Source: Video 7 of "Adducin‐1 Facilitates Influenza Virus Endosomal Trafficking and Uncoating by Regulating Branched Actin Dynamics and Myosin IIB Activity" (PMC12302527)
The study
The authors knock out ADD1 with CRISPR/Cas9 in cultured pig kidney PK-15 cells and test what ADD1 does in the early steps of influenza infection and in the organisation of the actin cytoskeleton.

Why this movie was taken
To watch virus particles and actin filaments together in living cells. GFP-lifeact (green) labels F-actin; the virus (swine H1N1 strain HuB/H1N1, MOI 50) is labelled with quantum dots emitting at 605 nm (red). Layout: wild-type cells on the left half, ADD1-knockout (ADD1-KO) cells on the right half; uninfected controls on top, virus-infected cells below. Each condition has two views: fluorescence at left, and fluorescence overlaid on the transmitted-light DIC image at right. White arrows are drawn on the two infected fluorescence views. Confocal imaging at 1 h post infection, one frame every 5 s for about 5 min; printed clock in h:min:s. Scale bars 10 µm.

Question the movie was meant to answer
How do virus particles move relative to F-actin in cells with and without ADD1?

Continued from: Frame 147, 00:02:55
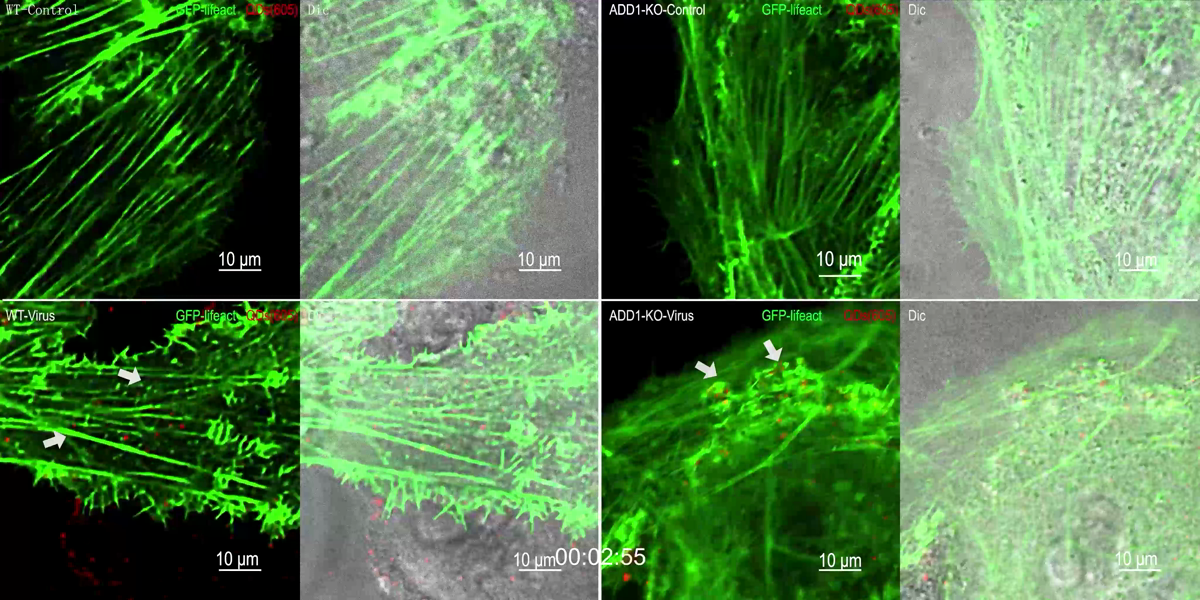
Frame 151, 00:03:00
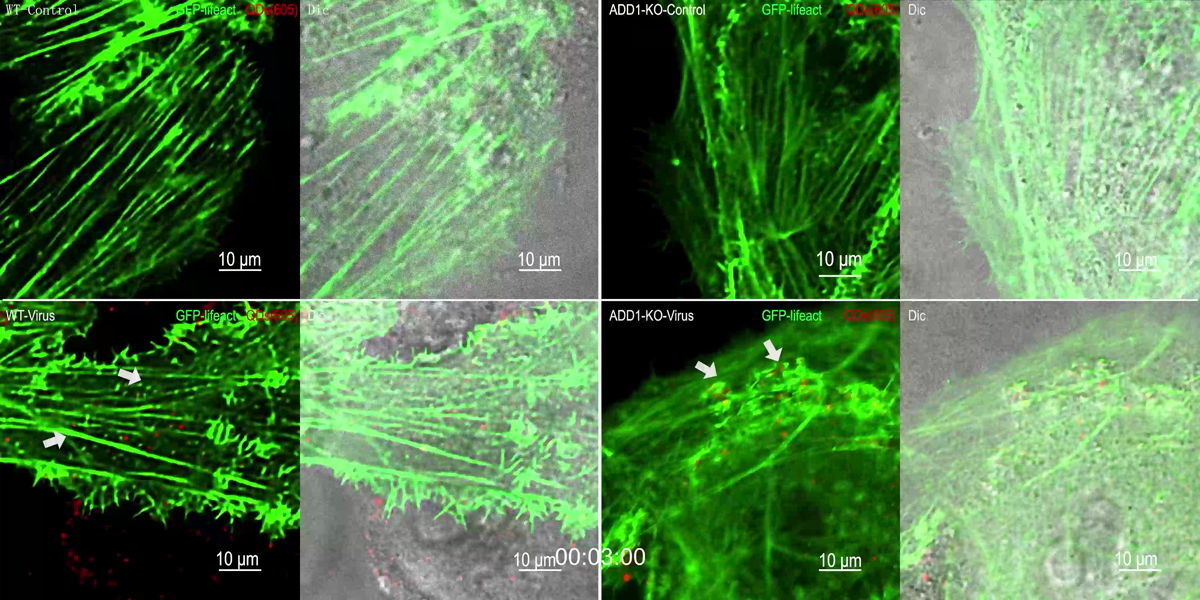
The virus stays confined over these 5 s, and its actin surroundings hold still. The knockout cell's particles remain under the rounded patch, at the right-hand arrow and below the clumps, and the wild-type cell's brighter particles keep their places between the fibres. Over the wild-type cell's neighbour, scattered dim spots become visible again after fading in the last interval. Virus is unlikely to leave and return this way, so quantum-dot blinking or focus is the likelier cause.

The uninfected cells bear on what the clumps mean. The wild-type control also carries an irregular, dense actin patch among its stress fibres, and the knockout control has ragged actin along some of its bundles. Clumped actin therefore needs neither virus nor loss of ADD1, which weakens my opening suggestion that it forms around particles. ADD1 loss could still change how much clumping occurs, but single cells cannot show that.

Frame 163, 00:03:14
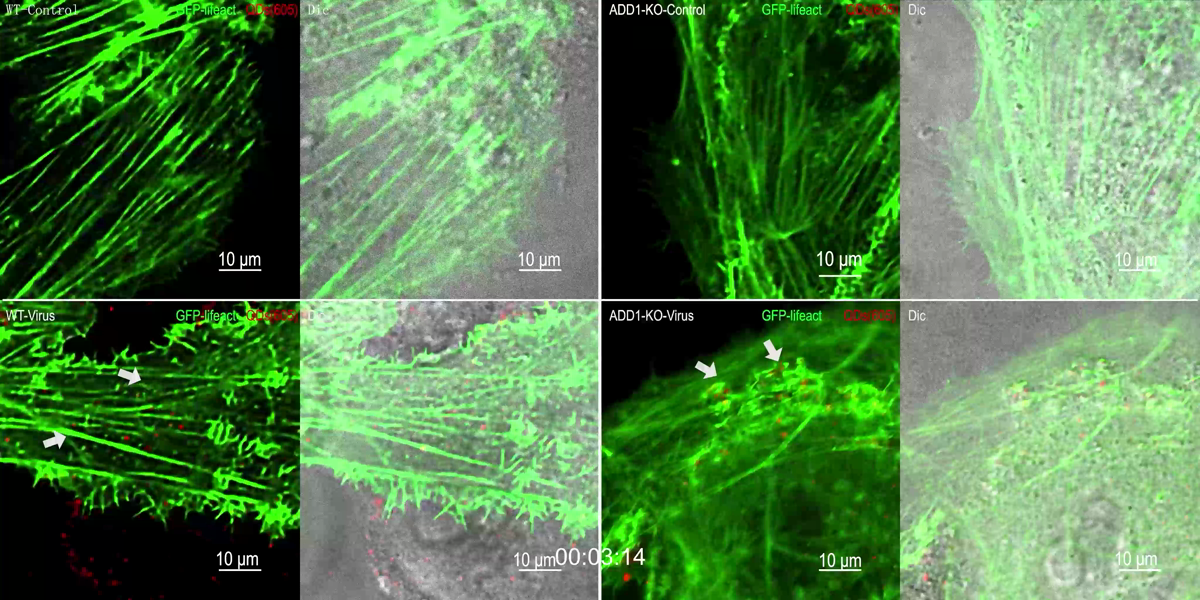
The virus stays confined in both infected cells over these 14 s, and no actin structure visibly grows, shrinks or slides. The knockout cell's particles remain at both arrows and below the clumps, and the wild-type cell's brighter particles keep their places between the fibres without a brief run out and back. Only dim spots, mostly over the wild-type cell's neighbour, vary, and they trace no path.

The actin itself could be expected to carry attached virus. In the outer zone of other spread cells, filaments often flow inward at roughly 0.3 to 1 µm per minute. Such flow would be too small to see in 14 s, but would have moved particles coupled to it by about 1 to 3 µm over the three minutes so far. The brighter particles show no such shared drift, so they probably sit over slow-flowing cortex or are not coupled to the moving filaments. This applies to both genotypes, so it reveals no ADD1 effect.

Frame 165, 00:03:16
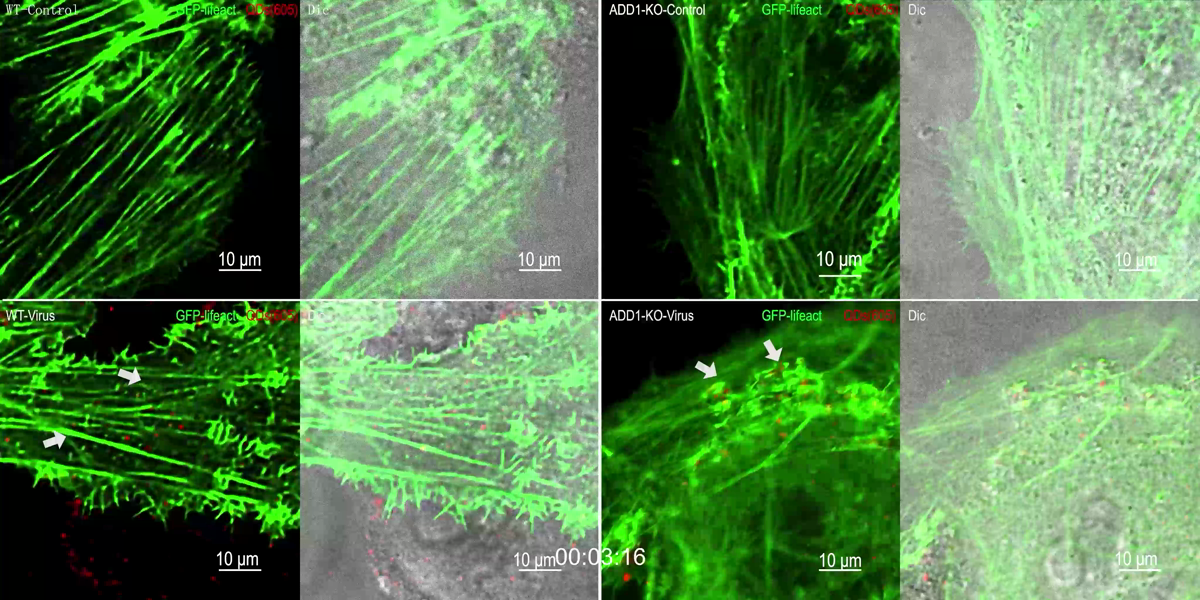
The virus stays confined in both infected cells over these 2 s, and the actin bundles and clumps keep their shape. The knockout cell's particles remain under the rounded patch, at the right-hand arrow and just below the clumps, and the wild-type cell's brighter particles stay between the same fibres.

The one apparent change is in the knockout cell's interior, where faint lifeact puncta and fine mesh around the dark, probably nuclear region become smoother all at once. In other cells, actin patches on endocytic pits or endosomes assemble and disperse one by one over roughly ten seconds or more, so this simultaneous loss is more likely image compression than actin disassembly. It also means that brief actin bursts around single virus-carrying vesicles could be missed here. The absence of visible remodelling therefore applies to the large bundles and clumps, not to fine actin that might help uptake in either genotype.

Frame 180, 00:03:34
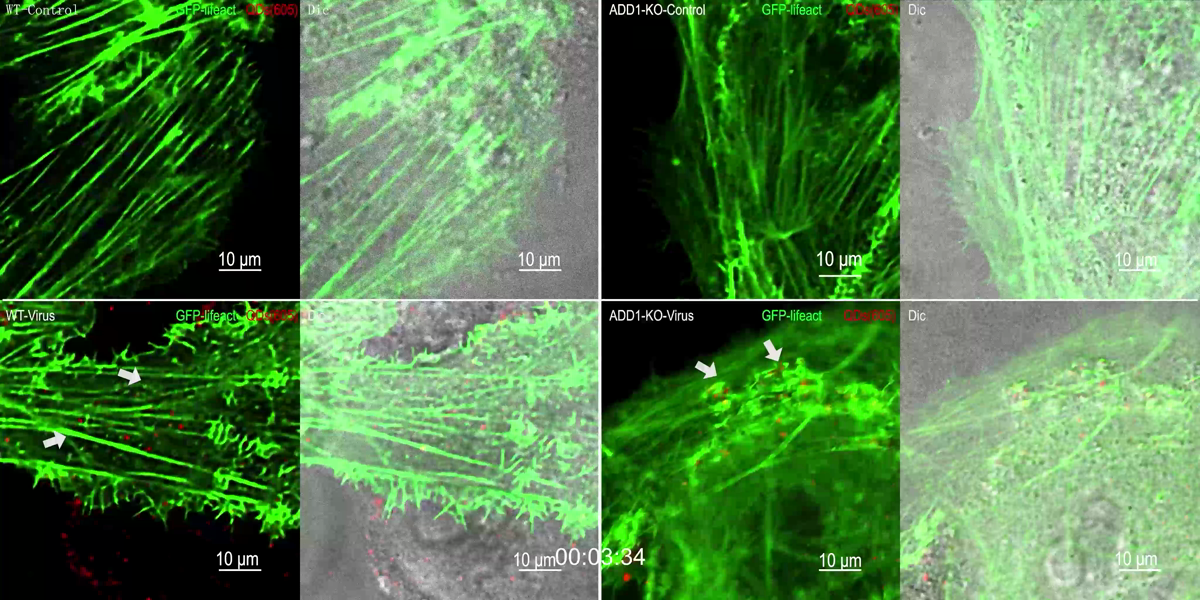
The virus particle by the infected wild-type cell's lower arrow leaves its place beside the stress fibre, where it had sat for over three minutes, and moves about 2 µm into a gap between neighbouring bundles. The shift takes only one or two exposures, then it stops. A long hold followed by a sudden short step suggests that a tether gave way or a motor engaged briefly, rather than steady diffusion. Nearby bundles do not bend or slide with it, so the actin is not simply carrying it. The knockout cell's particles remain at both arrows and below the clumps, with no such release.

The uninfected wild-type cell shows why the scaffold changes so little. Its stress fibres keep their tips near the cell margin, which neither advances nor withdraws, so these bundles are probably under balanced tension between stable adhesions. Active lamellipodia in other cells commonly advance about a micrometre or more in this time, and none is evident in either genotype. Capping matters most where filament ends grow quickly, as in those branched networks, so stable bundles are a poor test of lost ADD1 capping.

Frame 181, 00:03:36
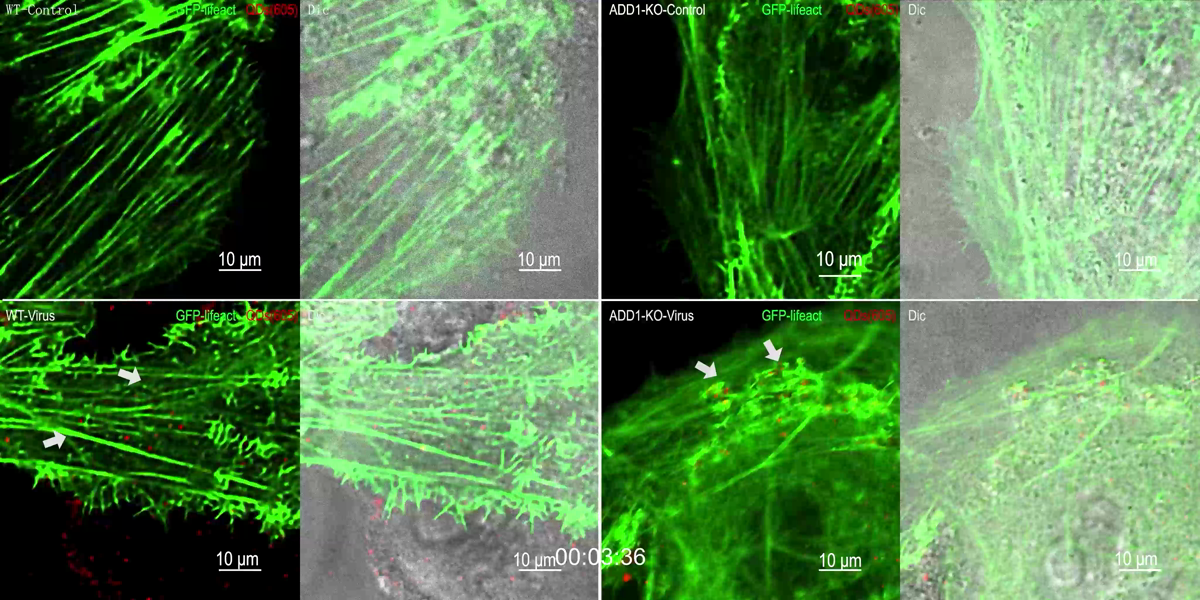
The virus and actin cannot be tested over these 2 s, which show one exposure twice. The wild-type particle that had just left the fibre at the lower arrow rests in the gap between bundles, and the knockout cell's particles lie where they have been throughout, under the rounded patch, at the right-hand arrow and below the clumps.

The knockout particles bear on adducin's other job, joining actin to spectrin. In red cells and some other cells, this membrane skeleton fences in surface proteins, so losing ADD1 might have let receptor-bound virus wander more freely. The opposite is seen so far, since wild-type particles wander and the knockout's do not. Many haemagglutinin–sialic acid bonds may hold each knockout particle, other adducins or linkers may keep the skeleton joined, or denser actin may hold virus that is already inside.

The fine lifeact texture around the knockout cell's probable nucleus smooths all at once again. As no new exposure was taken, this is compression rather than actin loss.

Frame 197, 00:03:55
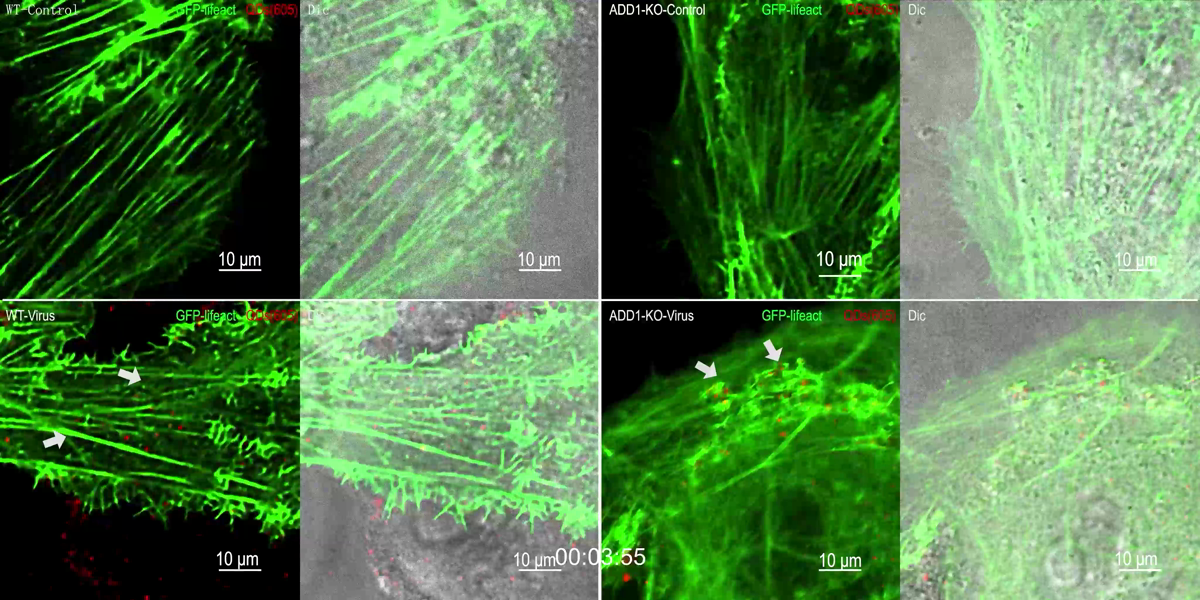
The released virus particle in the infected wild-type cell drifts back by about a micrometre along the gap between bundles over these 19 s, dimming as it goes, so it is loosely held rather than on a directed path. Other wild-type particles keep their places, and the knockout cell's remain at both arrows and below the clumps. Dim spots over the wild-type cell's neighbour fade again without tracing a path.

Where the knockout particles sit helps judge their stage. Most lie in the clumped-actin zone, roughly 20 to 30 µm from the rounded, probably nuclear structure in the DIC still, which matches the dark region in lifeact, and none has moved measurably toward it. In other cells, many influenza-carrying endosomes have gathered near the nucleus by about an hour, so the late-endosome alternative now looks less likely for these particles, though not excluded. Virus nearer the nucleus could lie outside this confocal plane. The wild-type nucleus is not clear enough for the same comparison, so this peripheral position cannot be credited to ADD1 loss.

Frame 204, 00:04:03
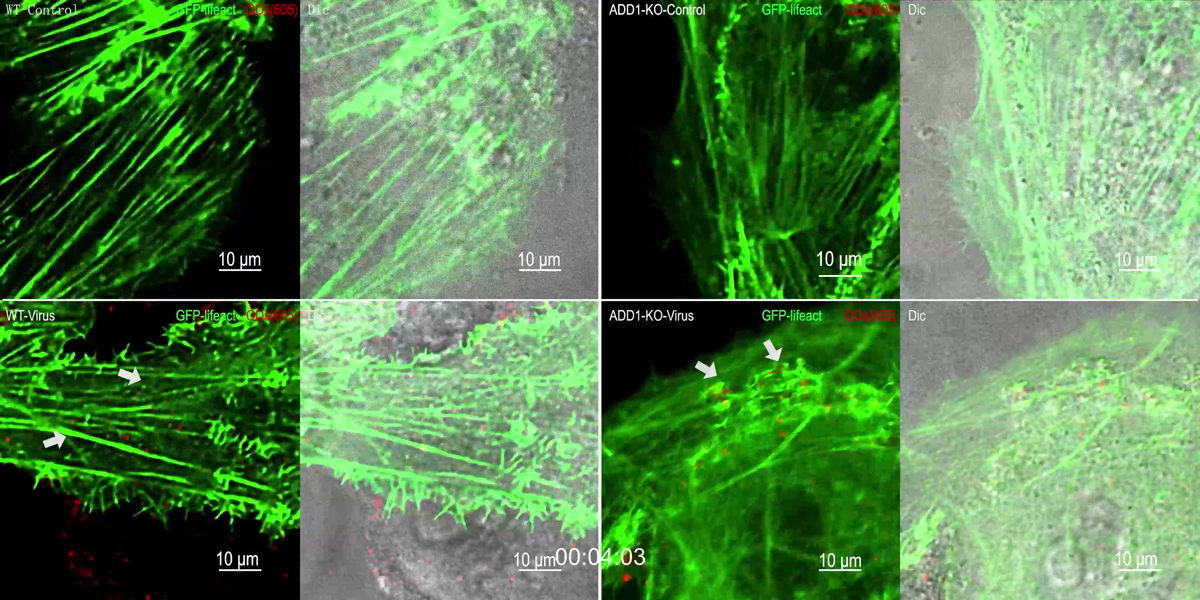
The loosened virus particle in the infected wild-type cell shifts back a little further, by less than a micrometre, over these 8 s, while the others there hold. The knockout cell's particles keep their places at both arrows and below the clumps, and no actin bundle, edge spike or clump visibly remodels.

The wild-type cell's neighbour helps test whether the probe itself causes stillness. At high levels in other cells, lifeact alters F-actin organisation and stress-fibre dynamics [PMC6397297], so it might slow both actin turnover and virus uptake. Yet a group of particles along the edge of this neighbour, which shows little or no lifeact signal, also keeps its position. Strong lifeact labelling is therefore not needed to hold virus still, and receptor attachment remains a likely explanation there. Nor does lifeact prevent movement, since some particles in the labelled wild-type cell have moved. It could still contribute to the steadiness of the actin in both genotypes.

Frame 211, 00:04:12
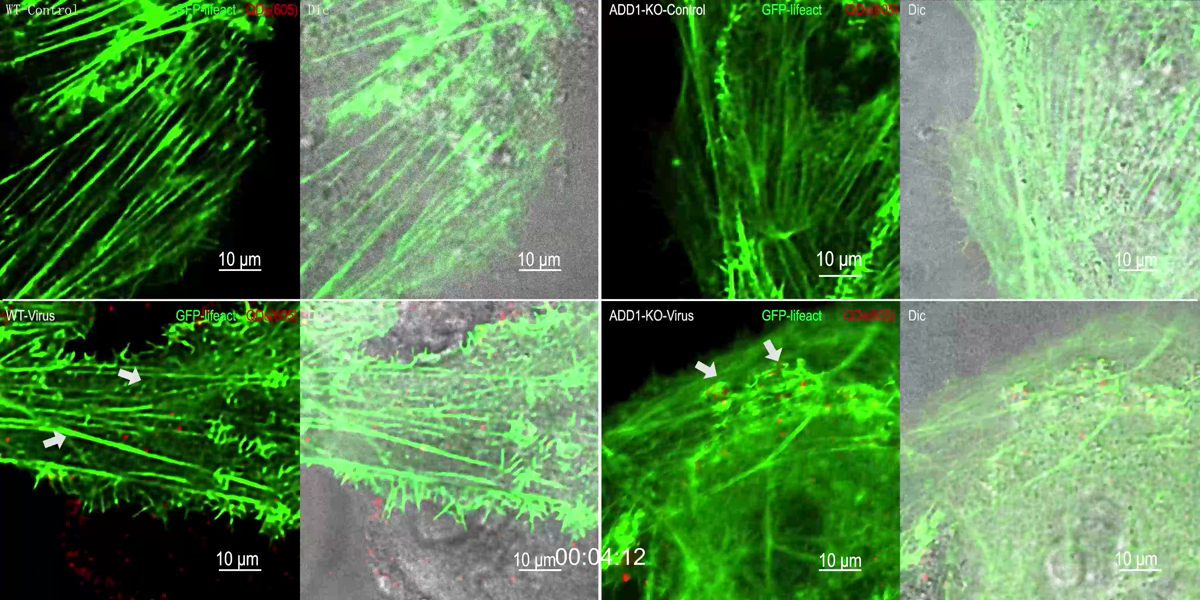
The loosened virus particle in the infected wild-type cell moves about 2 µm toward the thick stress fibre and comes to lie on its edge over these 9 s, probably meeting actin again. It dims as it does so, which makes this identification likely rather than certain. Detaching, wandering and returning suggests that wild-type virus exchanges between bound and free states.

The knockout cell's clumped actin neither contracts nor spreads. The particle groups at its two arrows, roughly 15 µm apart, keep their spacing from each other and from those below the clumps, so they serve as markers of any strain in the network. In other cells, myosin II draws loosely crosslinked actin together and would carry attached cargo with it. No such convergence is visible, here or earlier, so the clumps are probably anchored or mechanically balanced, unless the virus is not attached to them. The straight bundle leaving the clumps neither buckles nor slides, which fits steady tension. Neither genotype visibly uses actin contraction to move virus, but only the wild-type cell has released particles to wander.

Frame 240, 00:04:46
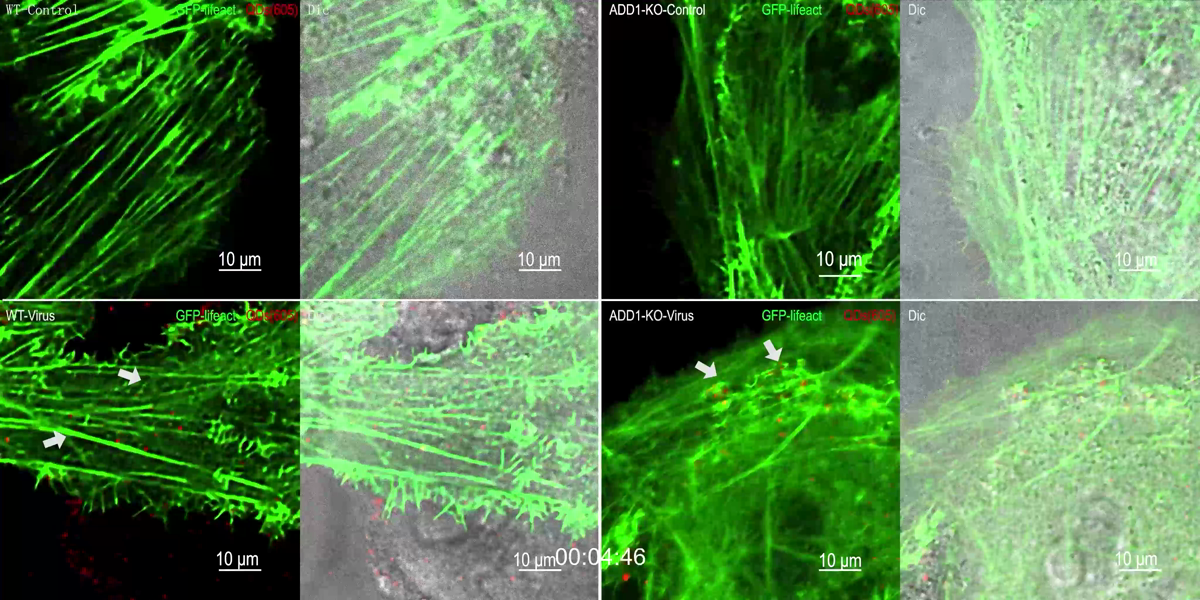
The bright virus particle that had left the infected wild-type cell's thick stress fibre, and then rested beside it for over three minutes, moves about 2 µm back against it near the end of these 34 s. The step takes roughly 15 s, close to 0.15 µm per second, so it again resembles slow actin-linked movement or release from a tether rather than a microtubule run. Near the lower arrow, a particle appears a few micrometres from where the wandering one was last seen on the fibre; it may be the same one, but no continuous path joins them. Other wild-type particles between the fibres hold still.

The knockout cell's particles keep their places at both arrows and below the clumps.

The infected wild-type cell's edge spikes thin, after diffuse lifeact had increased in both infected cells, which a rising focal plane would produce without any retraction. The uninfected wild-type cell's bundles dim together and keep their relative widths, so no selective loss of fine filaments is shown.

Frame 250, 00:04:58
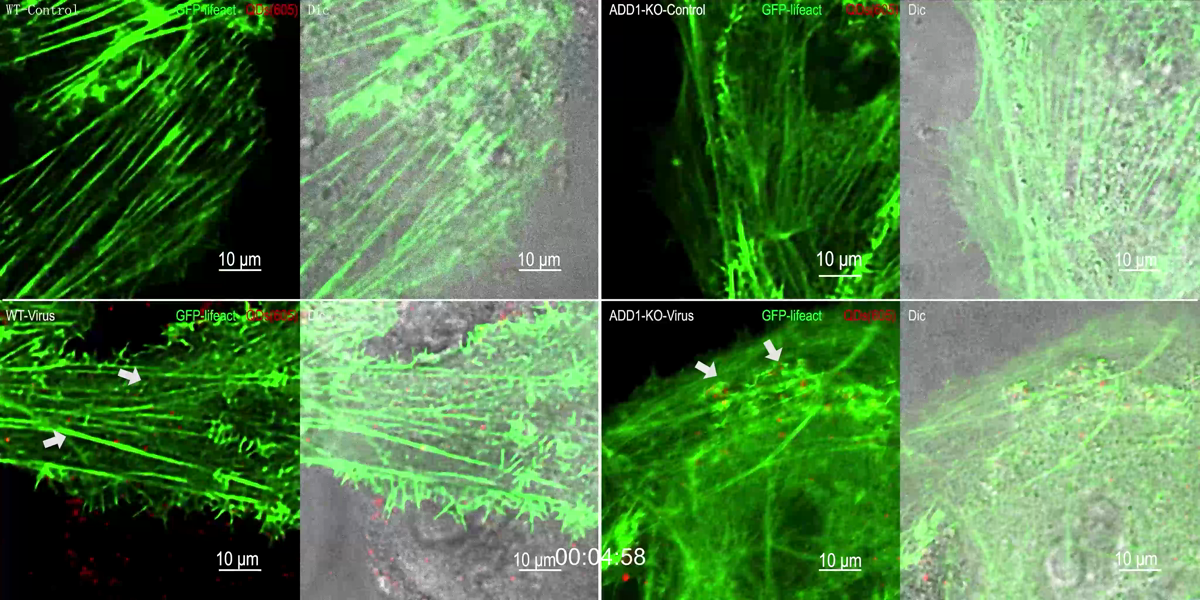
The virus in the infected wild-type cell makes two last small shifts over these 12 s. The bright particle stays on the edge of the thick stress fibre after its return, moving about half a micrometre, and the particle near the lower arrow moves about a micrometre. In the knockout cell, particles keep their places at both arrows and below the clumps.

Five minutes of tracking limits how freely the knockout particles can move. In A549 cells, influenza alternates on the surface between confinement and free diffusion at about 0.04 µm² per second [PMC7371231]. Even a quarter of that rate would have spread them roughly 3 µm, yet nearly all the bright ones end within about a micrometre of where they began, and the exception crept less than 2 µm. Multiple sialic acid bonds, receptor clusters, docked vesicles or dense actin could hold them.

In the wild-type cell, most particles are equally still, but a few have moved 2 to 8 µm in slow steps. These cells therefore show a difference in mobility in the expected direction, but a single cell of each genotype cannot tie it to ADD1.

